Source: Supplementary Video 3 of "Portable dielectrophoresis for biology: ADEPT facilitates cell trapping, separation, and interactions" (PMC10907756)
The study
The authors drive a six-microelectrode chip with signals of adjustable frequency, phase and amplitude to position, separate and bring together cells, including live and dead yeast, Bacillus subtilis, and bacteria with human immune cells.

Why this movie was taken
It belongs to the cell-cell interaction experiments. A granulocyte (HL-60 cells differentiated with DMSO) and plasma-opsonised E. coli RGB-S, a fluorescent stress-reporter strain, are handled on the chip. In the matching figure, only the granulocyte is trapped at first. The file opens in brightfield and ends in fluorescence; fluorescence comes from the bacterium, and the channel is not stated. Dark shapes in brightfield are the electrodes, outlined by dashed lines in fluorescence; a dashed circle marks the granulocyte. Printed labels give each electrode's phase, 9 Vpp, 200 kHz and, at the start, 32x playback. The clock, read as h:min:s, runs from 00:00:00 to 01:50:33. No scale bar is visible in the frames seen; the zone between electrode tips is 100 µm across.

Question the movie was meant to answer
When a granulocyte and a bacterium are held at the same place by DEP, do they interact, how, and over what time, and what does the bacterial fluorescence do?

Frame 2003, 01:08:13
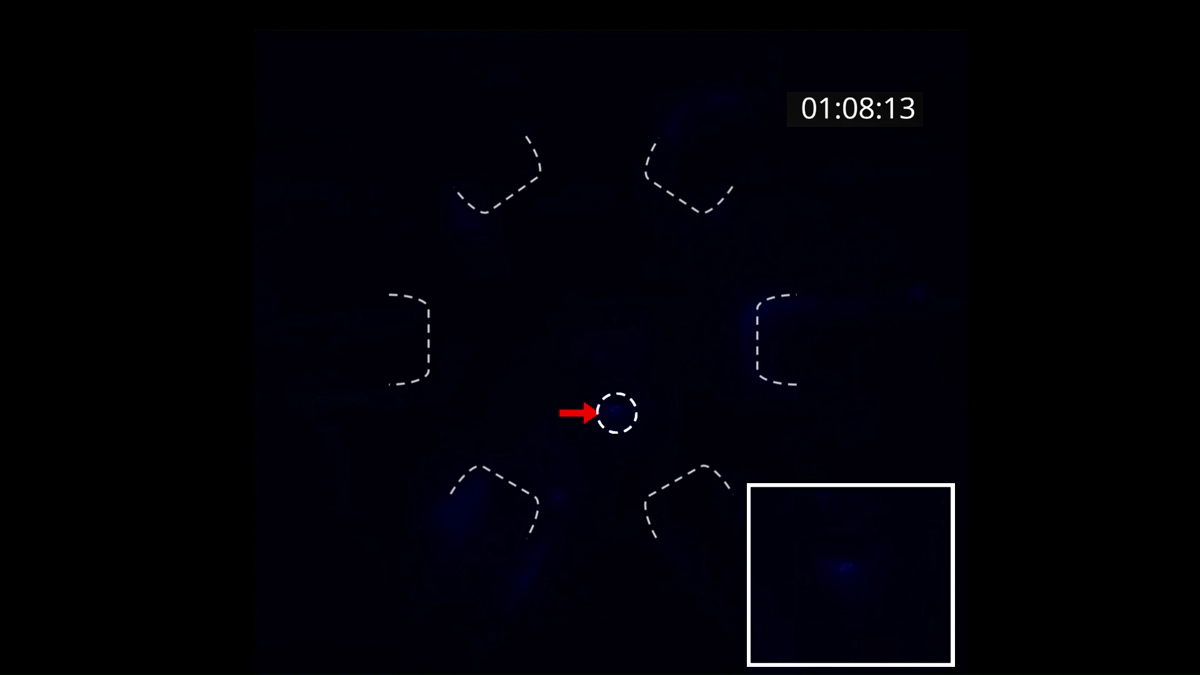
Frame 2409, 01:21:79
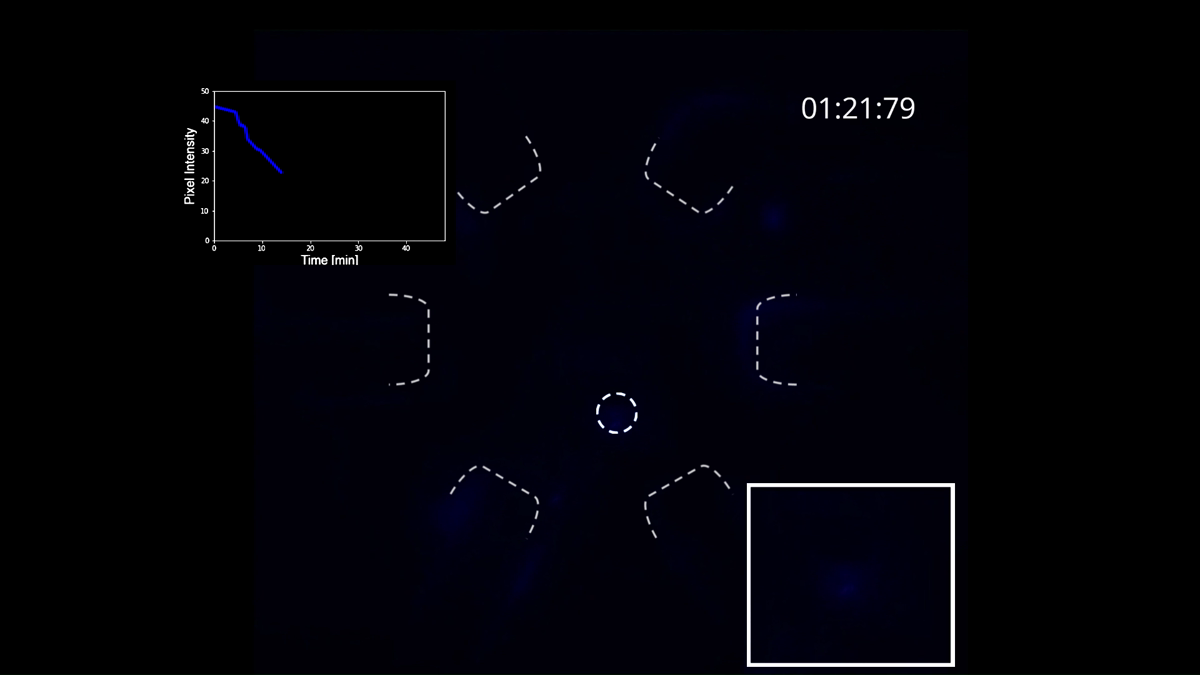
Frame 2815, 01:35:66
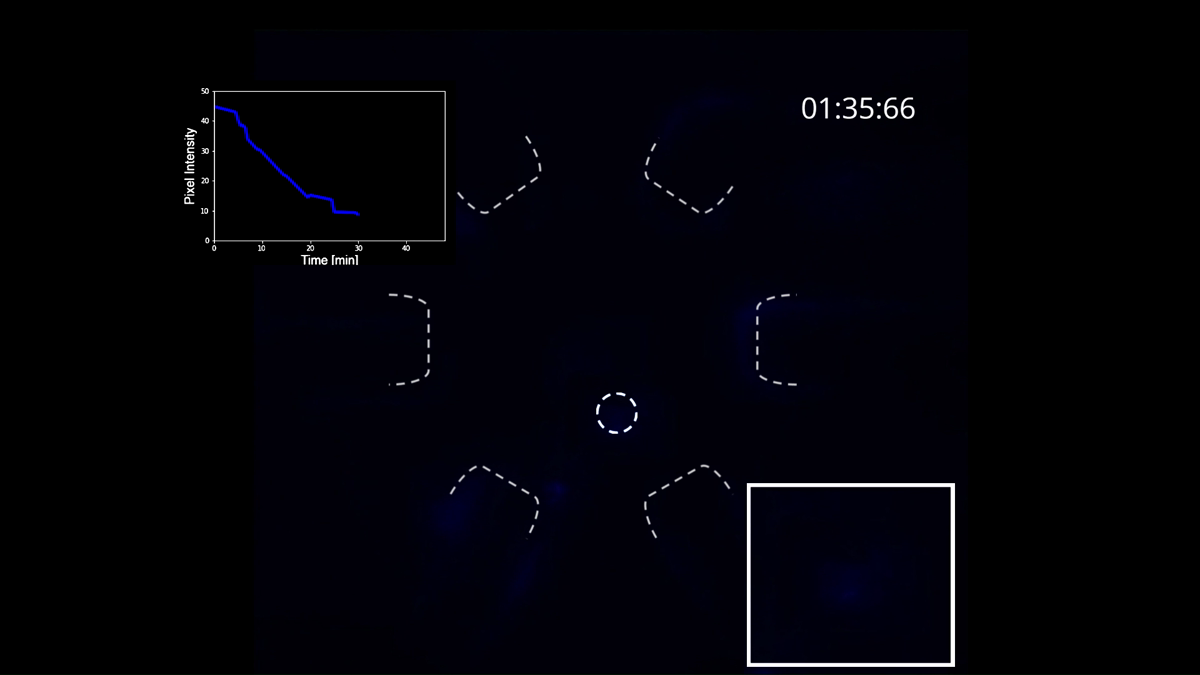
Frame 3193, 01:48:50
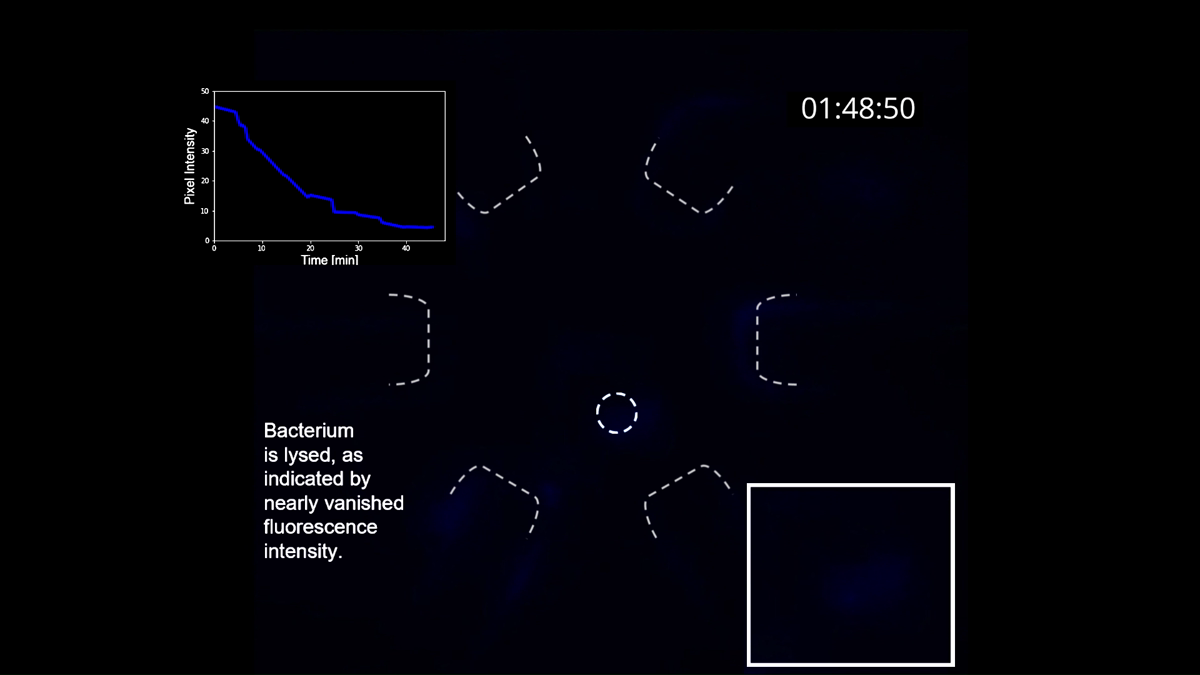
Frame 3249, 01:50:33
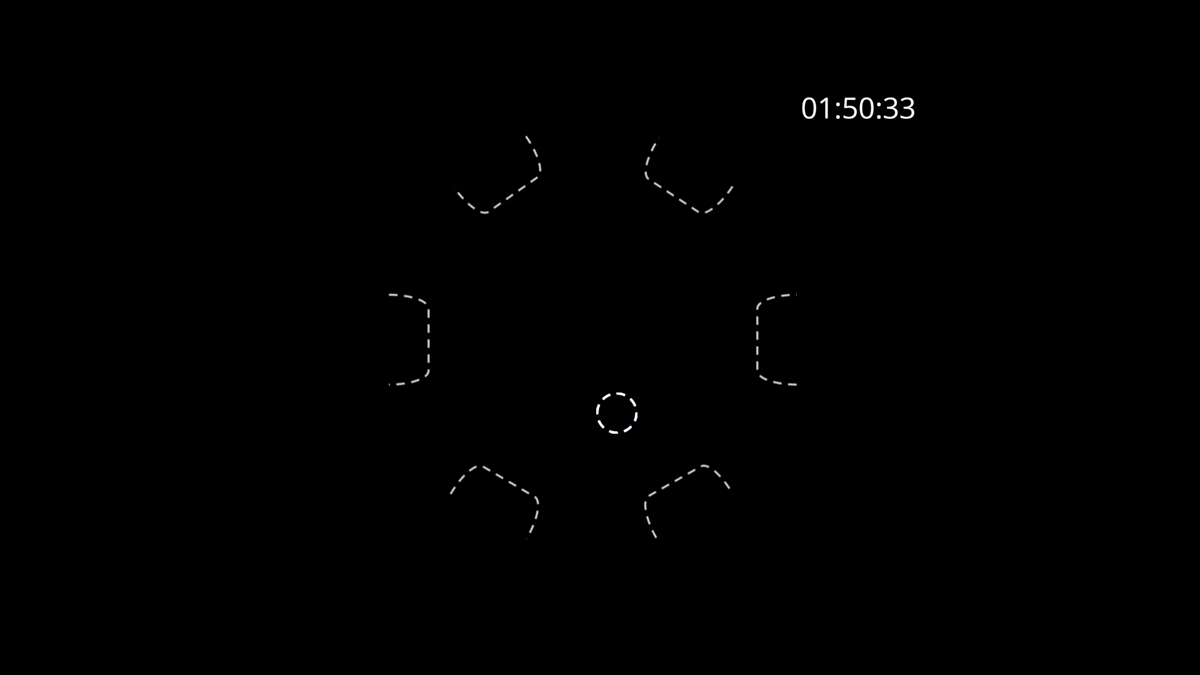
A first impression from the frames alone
Breaks in the bacterial decay curve fall close to multiples of five minutes. Seen: the plotted loss is a chain of nearly straight segments. The clearest bends or drops lie near 5, 20, 25, 30, 35 and 40 min, with weaker bends near 10 and 15 min. One exception is a drop near 6.5 min. Inference: bacterial killing has no obvious reason to keep a five-minute rhythm, so the drops probably reflect sparse sampling, refocusing, joined recordings or interpolation. The abrupt fall near 25 min would then not be envelope rupture, and only the slow overall decline could be biological. A less likely alternative is pulsed killing, such as repeated granule fusion, that happens to look periodic.

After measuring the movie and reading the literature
The 25-minute drop is missing from the pixels
In the one filmed cell, the sharpest late drop in the plotted bacterial fluorescence, near 25 minutes, is absent from all six brightness measures taken on the movie, but two of the other four drops do coincide with dimming, so the curve is probably part plotting effect and part real optical change.

The question is whether one engulfed E. coli loses fluorescence in jumps, as the animated curve suggests, and whether the jumps keep a five-minute beat. The decisive test, on the raw images, plotting data and focus log, cannot be run. Everything below is one cell in one compressed movie.

The curve has the breaks: falls landing at 25, 30 and 35 min, bends near 20 and 39. Before 20 min the rule fails, with the largest losses at 4-5 and 6-7. The clustering is not significant (p=0.09 late, 0.47 overall). The shape is confirmed; a general rhythm is not.

Do the pixels show the drops? With six measures and sliding control times the answer is mixed. At 24-25, the steepest late drop, none of six falls. At 4-5 five of six brighten. At 29-30 the expected step is too small to test. Against my reading, all six fall at 6-7, four of them beyond ordinary fluctuation, and all six at 34-35, two beyond it. So two of five plotted drops have a pixel counterpart. An injected cell following the plot was recovered, but if an unknown background was subtracted, the missing 25-min step is only about two standard deviations from expectation.

Slow decline is clear: spot contrast falls to about 0.4 and tracks the plot's general shape (correlation 0.988). The plot falls to a tenth, but background subtraction could account for that, so I draw nothing from it. After 20 min the plot fits the pixels no better than straight lines between its own five-minute values, in six of six measures, by small margins.

Fig. 5g gives four-repeat means at 1, 5, 10...45 min, and nine of ten agree with the animated curve within one unit. The plotted minutes run 1.17 times faster than the printed clock. Sparse nodes, joins or interpolation would fit the 25-min fall; Methods instead describe per-frame measurement, and the repeats may be re-contourings of this cell. The mechanism is inference, about 60%.

The early breaks fit movement: the spot jumps and brightens at clock 73.5, then dims at 75.3. The 34-35 dimming is unexplained; focus or true loss are both open.

The caution against calling the 25-min fall a rupture stands. The wider claim, that all drops are plotting effects, does not. Slow dimming is real in the pixels, but oxidant quenching of bacterial reporters is known (PMC9900177), so lysis is not shown. The other movies cannot test this.

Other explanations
1. Movement or focus of the bacterium: at clock 73.0-73.5 the spot jumps about 9 inset pixels and discs brighten 10-14%, then dim at 75.3. For: fits the 6-7 drop and could fit 34-35. Against: electrodes show no clear refocus; no dimming at 24-25. About 60% for 6-7, 30% for 34-35, 10% for 24-25. No focus log to test it.
2. Real stepwise loss (rupture, pulsed granule fusion): for, dimming at 6-7 and 34-35, in 6 of 6 measures each, extreme in 4 and 2; zero-lag derivative correlation p=0.03 in one of six measures. Against: no fall at 24-25, the biggest late drop (0 of 6); brightening at 4-5 (5 of 6); lag-allowed correlation p=0.06-0.14; bacterium still visible after each. About 8% that one or more plotted steps is bacterial.
3. Joined recordings or lamp steps: no clear field or electrode step at late breaks (electrode TR -3% at 25 min, BL below about 2%). Frame-difference spikes at 76.5, 85.0, 91.5, 101.4 look like caption changes (inference). About 5% as an optical cause.
4. Irregular measured steps that fall near multiples of five by chance: not excluded (p=0.09 late, 0.47 overall). About 25%; compatible with rivals 1 and 2.

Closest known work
Nearest: PMC10907756 (source, opened): same experiment, same five-minute values in Fig. 5g; left as new is only a technical note that the animated curve has extra steps, one absent from the pixels. PMC8545105 (passages opened): single bacteria in Dictyostelium imaged every 30 s in five focal planes, fluorescence extinction taken as killing; same readout, different phagocyte, guarded against focus loss. PMC5839695 (passages opened): redox probe in E. coli oxidised within seconds of phagocytosis by neutrophil-like cells; fast changes are possible, at entry. PMC9900177 (passages opened): GFP S. aureus quenched in neutrophils in an oxidant-dependent way, so loss of signal need not be lysis. PMC10442448 (passages opened): RGB-S design; blue is a grpE-driven mTagBFP2. None reports five-minute steps in the passages read.

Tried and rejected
Five-minute rhythm by shuffling and free period search: not significant (a check breakpoint test p=0.21). Integer-minute knots: best offset 0.1-0.2, calibration-limited. My first reading, that no drop has a pixel counterpart, was rejected by a check (2 of 5 do). The argument from total amplitude (0.10 plotted against about 0.41 spot contrast) was withdrawn because an unknown background offset can explain it. The claim that clock misalignment cannot hide the 25-min step was withdrawn for the same reason. Gamma, disc size and inset variants tried. Disc maximum in a check discarded (dashed circle).

